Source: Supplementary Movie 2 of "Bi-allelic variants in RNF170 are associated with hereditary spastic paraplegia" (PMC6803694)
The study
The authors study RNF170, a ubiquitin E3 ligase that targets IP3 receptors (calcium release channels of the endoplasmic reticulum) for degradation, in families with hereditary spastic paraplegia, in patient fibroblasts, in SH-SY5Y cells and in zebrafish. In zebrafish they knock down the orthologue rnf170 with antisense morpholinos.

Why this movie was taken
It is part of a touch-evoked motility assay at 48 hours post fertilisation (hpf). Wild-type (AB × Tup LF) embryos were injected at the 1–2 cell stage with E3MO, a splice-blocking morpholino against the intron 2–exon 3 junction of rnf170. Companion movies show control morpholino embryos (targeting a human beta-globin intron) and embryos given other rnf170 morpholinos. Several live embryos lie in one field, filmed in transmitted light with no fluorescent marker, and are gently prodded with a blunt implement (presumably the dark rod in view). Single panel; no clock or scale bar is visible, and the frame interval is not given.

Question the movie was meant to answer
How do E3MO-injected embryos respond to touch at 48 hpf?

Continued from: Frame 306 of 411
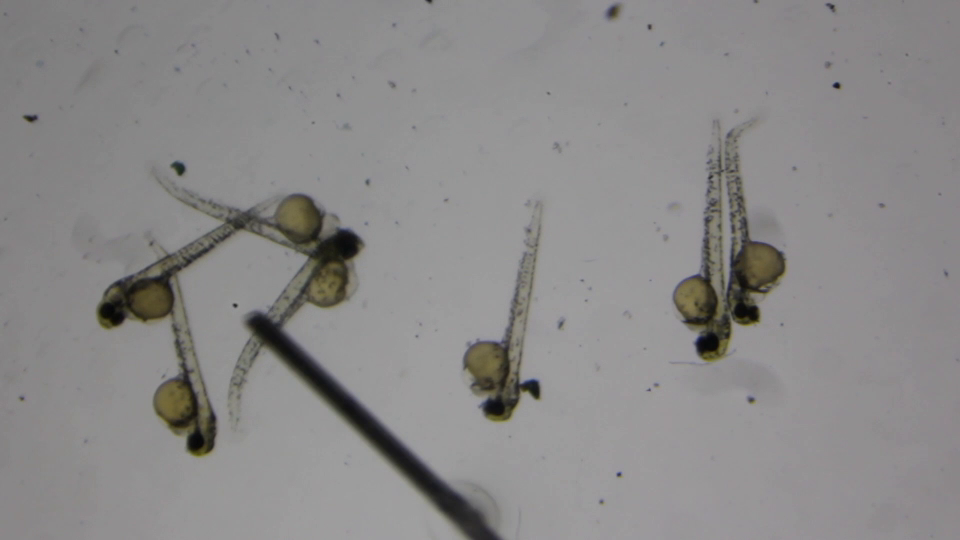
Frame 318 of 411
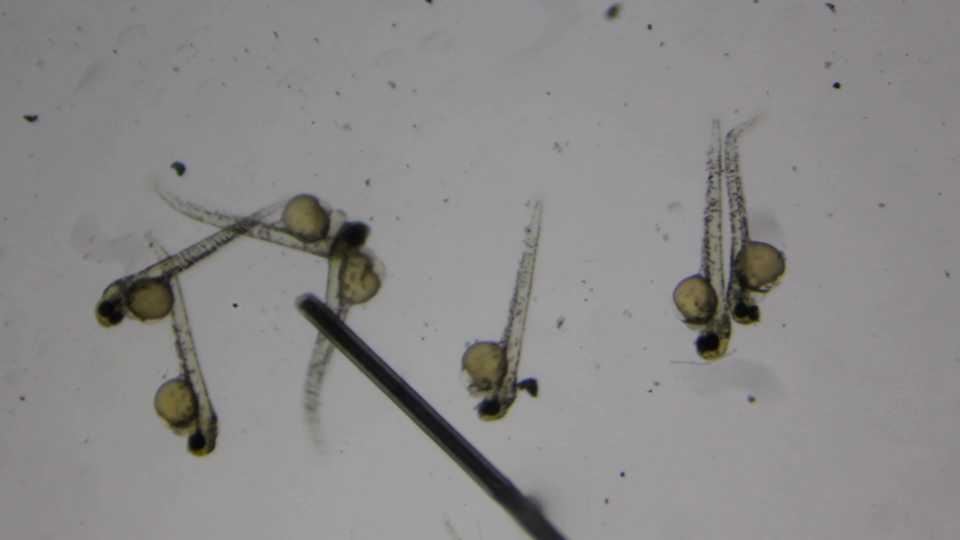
The touched embryo in the head-to-head pair is again carried rather than swimming. Its tail swings toward its yolk side in two steps, both while the rod sweeps that way. It lies still when the rod pauses and does not follow when the tip briefly backs off, as expected of a body pushed from one side. The tail travels farthest, the yolk less and the head hardly at all, and no opposite beat appears, so alternating motor drive to the left and right trunk muscle is not evident. The tail is still blurred and moving, leaving a weak contraction possible.

Its curve is much the same at rest as in motion, again suggesting a fixed body shape. Repeated contact therefore strengthens the case for a weak escape, while curvature and probable oedema keep general toxicity in play. Its partner shifts slightly, probably nudged; none of the others swims.

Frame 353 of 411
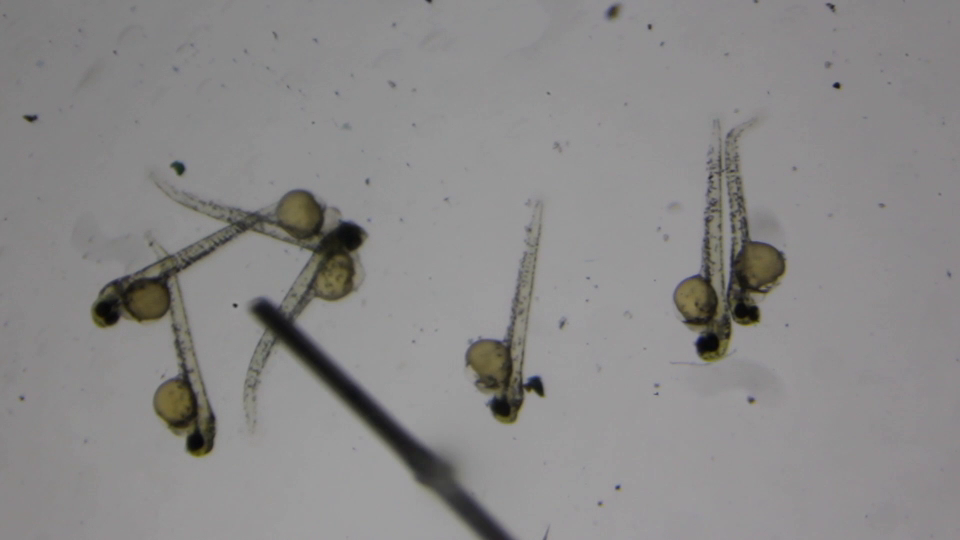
The touched embryo in the head-to-head pair gives another hint of its own muscle response, swinging away from the rod in two quick steps, but it still does not swim. Its tail first settles and lies still while the tip moves back over its trunk. In the first step the body swings away from the yolk side as the tip moves the same way, so a push explains it. In the second the tail and trunk blur and swing on by about as much while the tip is sharp and almost still; the tip then backs off slightly, leaving the trunk clear of it. Water quickly damps a body this small, so simple coasting is less likely.

However, head, yolk and tail move like a lever and the curve barely changes, where a muscular bend should alter it. A quick unseen jab is therefore also possible. If it is a twitch, touch reaches the muscle without starting rhythmic swimming.

When the tip later crosses the trunk, the body hardly moves. Its partner shifts slightly. The apparent movement of the previously carried embryo's head, as the rod passes near it, is probably refraction; none swims.

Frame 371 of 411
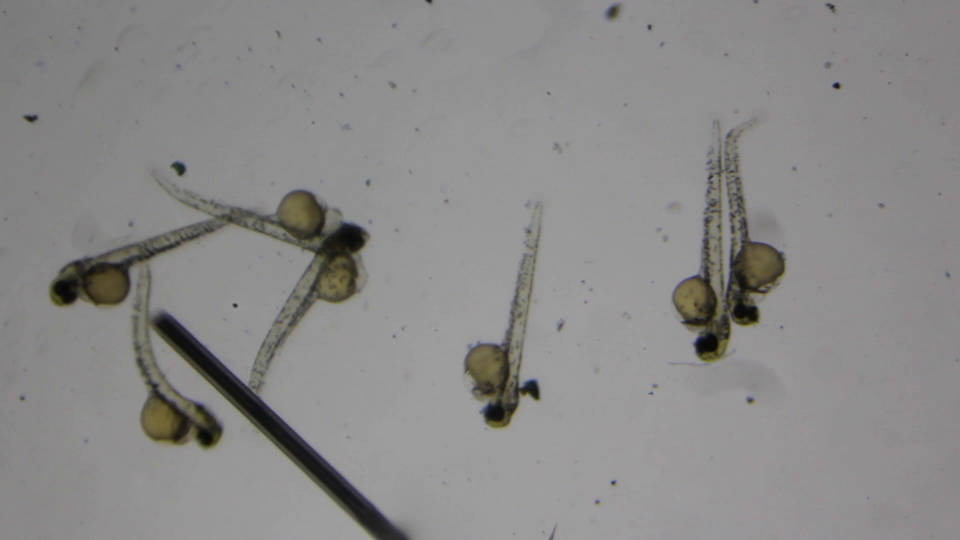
Two crossed embryos, one of them the earlier swimmer, now move when touched, and the lower one may be adding its own muscle force to the rod's push. The lower one lies still and straight while the tip rests over its mid-trunk. As the tip moves sideways, its trunk bows away within about two frames and its head and yolk rotate. In normal fish, an escape to touch on one side usually bends the body away from it, by contraction of muscle on the opposite flank. This bow is hollow toward the rod, as expected if the mid-trunk is pushed while water drag holds back both ends.

However, most of the bow is complete while the tip has gone only part of its way, and the head and yolk slip head-first, a direction the sideways push does not supply, so trunk contraction probably contributes. The rotated head and yolk rule out refraction alone. The upper embryo moves head-first, nearly straight and briefly blurred. Its yolk travels about as far as the rod tip and the trunk pressed against it, which favours a shove over swimming, though a short tail burst could be missed. The others do not respond.

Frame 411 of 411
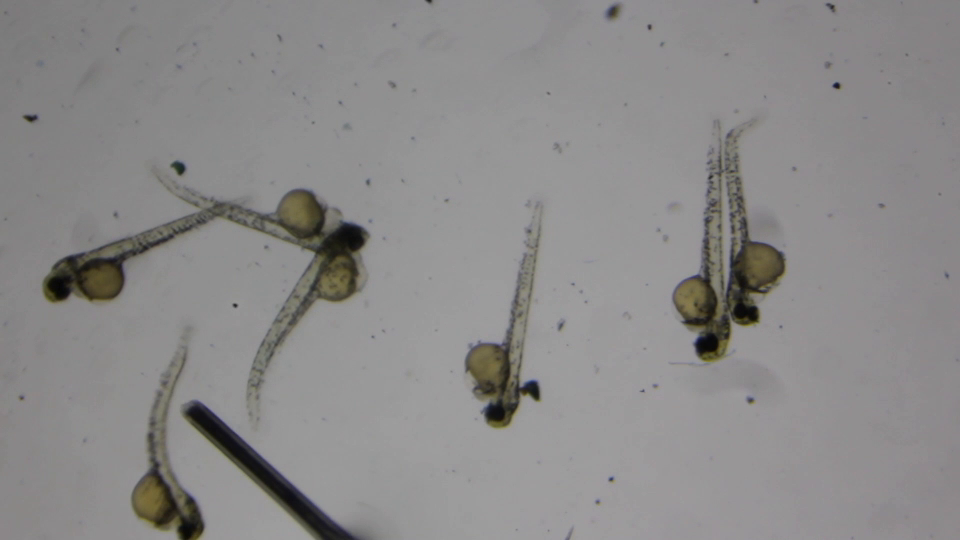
The lower of the two crossed embryos ends the movie with a weak escape of its own, the second convincing response in this group. When the sideways push is released, its bowed trunk straightens and it slips a little further head-first, by recoil or a tail stroke, then lies nearly still with the rod over its trunk. As the rod moves off, the trunk bends sharply within about two frames, eases, bends again while the rod is drawing further away, and later flicks once more, two tail positions blurring into one frame. A clear gap lies between body and tip during the later bends, so pushing cannot cause them, and the rod's retreating wake should draw the trunk toward it, not bow it away. The same flank shortens each time, and the body creeps head-first by about a third of its length without clear alternating strokes. Touch therefore reaches trunk muscle here, but the drive is halting and probably not properly rhythmic.

The upper embryo stops soon after the push, which fits a shove. The other five do not swim.

Across the movie, touch can reach muscle, but most prods evoke no clear swimming and the two clear responses are brief or feeble. Weakened neural or muscle output after rnf170 knockdown could explain this, as could malformation or morpholino toxicity; comparison with controls and the other morpholinos must help decide.

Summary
In normal zebrafish, skin touch neurons excite hindbrain and spinal circuits that drive a sharp trunk bend and then rhythmic swimming. In these seven E3MO embryos that chain rarely produced visible swimming. No clock is shown, so times are frame numbers. All embryos lay still before contact (frames 1–24). The first three were handled repeatedly without escaping, although some apparent touches were only refraction around a rod at the water surface (45–67, 114–158). Two were dragged across the dish (100–106) and the third was swept into another embryo (159–166), all moving with the rod. That other embryo later made the one full escape: a sharp bend, a counter-swing and alternating tail beats that carried it about one body length (207–218), then rest. One of the head-to-head pair probably bent its trunk once (241–246), was mostly dragged afterwards, and possibly twitched again (343–346). The lower of two crossed embryos bowed as the rod pushed it (366–371), then flexed several times and crept forward with the rod clear of it (394–407). Touch can therefore reach muscle, but output is rare, brief and weak.

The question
The movie answers this largely. E3MO-injected embryos mostly do not swim away when touched, even after strong handling (25–37, 100–106, 159–166). In a companion control movie, touched embryos leave the field within about three frames. The response is reduced rather than abolished: one embryo escapes briefly (207–218) and another flexes and creeps forward (394–407). A bend at 241–246 is probable; a twitch at 343–346 is uncertain. Fast contractions could be lost in blur, contact force varies, and not every embryo was tested cleanly. The frame interval is unknown, so speed and latency cannot be measured. The control comparison ties the weakness to E3MO injection, but this movie cannot show that it is due to rnf170 loss, nor separate neural or muscle failure from malformation or toxicity.

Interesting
1. The yolks are nearly spherical, with little obvious extension along the trunk, whereas companion control embryos have a tapering one. With curved trunks, a hooked tail and probable pericardial oedema (frames 1, 306, 411), this suggests disturbed development or toxicity. I am fairly sure of the difference. Such defects do not prove toxicity: zebrafish lacking the muscle gene dusp27 also combine oedema, a curved tail and a feeble touch response (PMC3917250). Test: high-magnification scoring against stage-matched controls, p53 co-knockdown, morpholino-resistant rnf170 mRNA rescue, and stable mutants.

2. The clear escape starts normally, with a strong bend and alternating beats, but soon stops (207–219), and the other clear response is a few halting bends on one flank (394–407). Rhythmic drive, neuromuscular transmission or muscle calcium release may not be sustained, though a neighbour may have blocked the first. Confidence is low. Test: high-speed video of isolated embryos, motor nerve recordings and muscle calcium imaging.

3. Siblings differ: one escapes and one creeps while strongly handled ones do not. Residual rnf170 splicing, dose or malformation could explain this. The difference is fairly clear; its cause is a guess. Test: score each embryo under a calibrated touch, then measure its splicing by RT-PCR.

